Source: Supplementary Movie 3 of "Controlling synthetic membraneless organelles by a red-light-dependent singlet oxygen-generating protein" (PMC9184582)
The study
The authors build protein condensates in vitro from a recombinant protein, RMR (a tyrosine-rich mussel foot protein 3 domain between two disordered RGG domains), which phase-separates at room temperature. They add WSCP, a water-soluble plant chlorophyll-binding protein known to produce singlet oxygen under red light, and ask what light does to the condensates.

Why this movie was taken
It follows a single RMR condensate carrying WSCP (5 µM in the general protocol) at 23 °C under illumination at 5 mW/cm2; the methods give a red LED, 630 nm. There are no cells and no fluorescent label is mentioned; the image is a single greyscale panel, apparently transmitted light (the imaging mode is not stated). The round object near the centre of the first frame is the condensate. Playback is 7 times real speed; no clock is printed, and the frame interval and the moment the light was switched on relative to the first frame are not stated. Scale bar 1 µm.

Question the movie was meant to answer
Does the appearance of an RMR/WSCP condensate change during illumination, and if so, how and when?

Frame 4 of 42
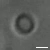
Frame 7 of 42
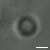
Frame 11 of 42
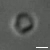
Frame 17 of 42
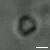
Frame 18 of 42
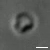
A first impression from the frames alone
The condensate loses its round form from one site on its edge instead of changing all over. Seen: the rim is fairly even through frame 7. One lower flank then flattens and strengthens over about three frames (8 to 11), and by frame 18 it is the strongest feature. The rest of the outline stays curved for longer and outer size hardly changes. Established: a uniform liquid droplet should be kept round by surface tension. Diffuse red light and singlet oxygen made throughout a droplet this small have no obvious reason to choose one side. Inference: hardening may nucleate at a local site, such as a glass contact, a WSCP-rich spot or an RMR cluster, and then fix the shape there. The background predicts a light effect but not a one-sided start. There is one condensate and no dark control, and a slow tilt or focus drift under oblique light could also produce a one-sided band.

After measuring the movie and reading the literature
One lit protein droplet becomes angular, flank by flank
In the one droplet filmed under red light, one flank develops a strong dark band over about 10-20 seconds, but the outline also moves inward on at least one other flank at about the same time, so a start from a single point is not shown.

The tests that would settle this cannot be run on these files: a dark control at the same magnification, a known light onset, focal stacks and flank-by-flank stiffness. Everything below concerns one LED-lit droplet (1 of 1), so it cannot be generalised.

The study asks what red light does to a protein droplet carrying a chlorophyll protein that makes singlet oxygen. Its answer is crosslinking: round liquid droplets become irregular, shrunken particles. The first reader proposed that this droplet loses its shape from one site.

The one-sided dark band is real. The lower-right rim deepens from -37 grey levels at frames 7-8 to -55 by frame 11 and -72 by frame 18, and keeps nearly one angle to the end. In contrast it leads: the top strengthens only from about frame 17. Paper Fig 4b shows the same droplet with the same band at 20 s.

The outline does not support a single starting site. The left flank moves in from 9.25 to 8.58 px by frames 10-11, alongside 9.90 to 9.25 px at the band flank; the upper right falls by frames 6-7; the lower-left corner moves out. Relative to the mean radius, the left flank changes at frame 11 and the band flank at frame 17.

This has limits. With a fixed threshold the band flank stalls after frame 7, so some of its retraction may reflect the darker rim. Two edge definitions shrink in every sector at frames 6-7, as focus change or overall shrinkage would give. Re-centring could pass part of a dent to the opposite side; I estimate too little to explain the left flank, but did not simulate it.

Focus alone is less likely. One Movie 2 droplet, with no illumination mentioned, has a 3-fold mode of 0.002-0.016 when isolated, against 0.07-0.09 here, but 0.04 beside a neighbour, and its rim-depth measures overlap the lit droplet.

Across the 3 lit condensates filmed, 2 become many-sided. In Movie 4 a focused laser is followed by a dent at one flank (-2.8 px, frame 18) and then several lobes, but its unlit neighbour could not be traced reliably and the lit trace later jumps. Movie 5, with less WSCP, shows no facets in sampled frames.

Best reading: patchy crosslinking and shrinkage fixing several facets, about 55%; one local site, about 20%. The cause is untested. The nearest outside result is interface-first, heterogeneous hardening of ageing FUS condensates. What remains new is the flank order in one 50 by 50 pixel movie: an ordinary detail of a transition already reported.

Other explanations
(1) Hardening from one local site (first reader), about 20%. FOR: band flank strengthens first in contrast (f9-13; top f17); Movie 4 can dent at one flank first; band angle fixed for about 30 frames, whereas a free 0.8 um-radius sphere in water should turn by radians in 40 s (my estimate, about 0.4 rad2/s), so probably stuck to a surface, unless the clip was aligned or tracked. AGAINST: left and upper-right outlines change no later than lower right. A contact site or WSCP patch is not imaged; WSCP confocal images are too noisy to show one.
(2) Tilt, focus or oblique light, about 15%. FOR: all-round radius drop at f6-7, rim contrast varying between frames (f5, f17), fixed rim asymmetry in Movie 2 (first-mode 9-14 grey), and rim measures that overlap the Movie 2 droplet. AGAINST: by eye Movie 2 droplets change focus without lasting facets, and the isolated one keeps a 3-fold mode of 0.002-0.016.
(3) Collision, partial fusion or wetting, about 10%. FOR: objects pass; a fusing pair in Movie 1 has straight dark flanks; the Movie 2 droplet's 3-fold mode rises to 0.04 beside a neighbour. AGAINST: no object stays at the lower-right flank in f7-11.

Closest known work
Nearest: PMC9184582 (source, opened), same droplet, irregular shrinkage and the band visible in Fig 4b. Left as new: only the order of contrast and outline change by flank, in one droplet.
PMC12479745 (opened, passages): ageing FUS condensates; spatially heterogeneous solid starting at interfaces, then core gelation. Same: patchy hardening. Differs: AFM, hours, no light.
PMC11288893 (opened, passages): solid crust on FUS droplets over days to months. Differs: slow, beta-sheet.
PMC8924231 (opened, passages): simulations; a preformed droplet that matures stays nearly round. Differs: this one becomes angular without visible fusion.
PMC13183982 (opened, one passage): UV-treated condensates, circularity and arrested fusion; no flank order in that passage.

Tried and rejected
Mask tracking failed on several frames (25, 36, 39, 42 and others); replaced by polar contours with three edge definitions, which do not fully agree. Movie 4 pixel-change maps were dominated by droplet displacement. The re-centred Movie 4 contour has no valid numerical control: the unlit Trap 2 trace jumped between diffraction rings by up to 7.3 px, more than the 2.8 px dent. In the lit droplet the left dent reads only -0.4 px at f35, -7.0 at f41 and 0.0 at f151, although the sheet still shows a lobed particle, so the trace also jumps or the particle turned; the local-first dent rests on f18-31 plus the images. The droplet also shifted about 10 px in the trap around f13-21. Trap 2 and Movie 5 were judged by eye; the Movie 5 contrast change follows contact with a neighbour. Searches 24, 34 and 35 gave little of use, so absence from print is not established.

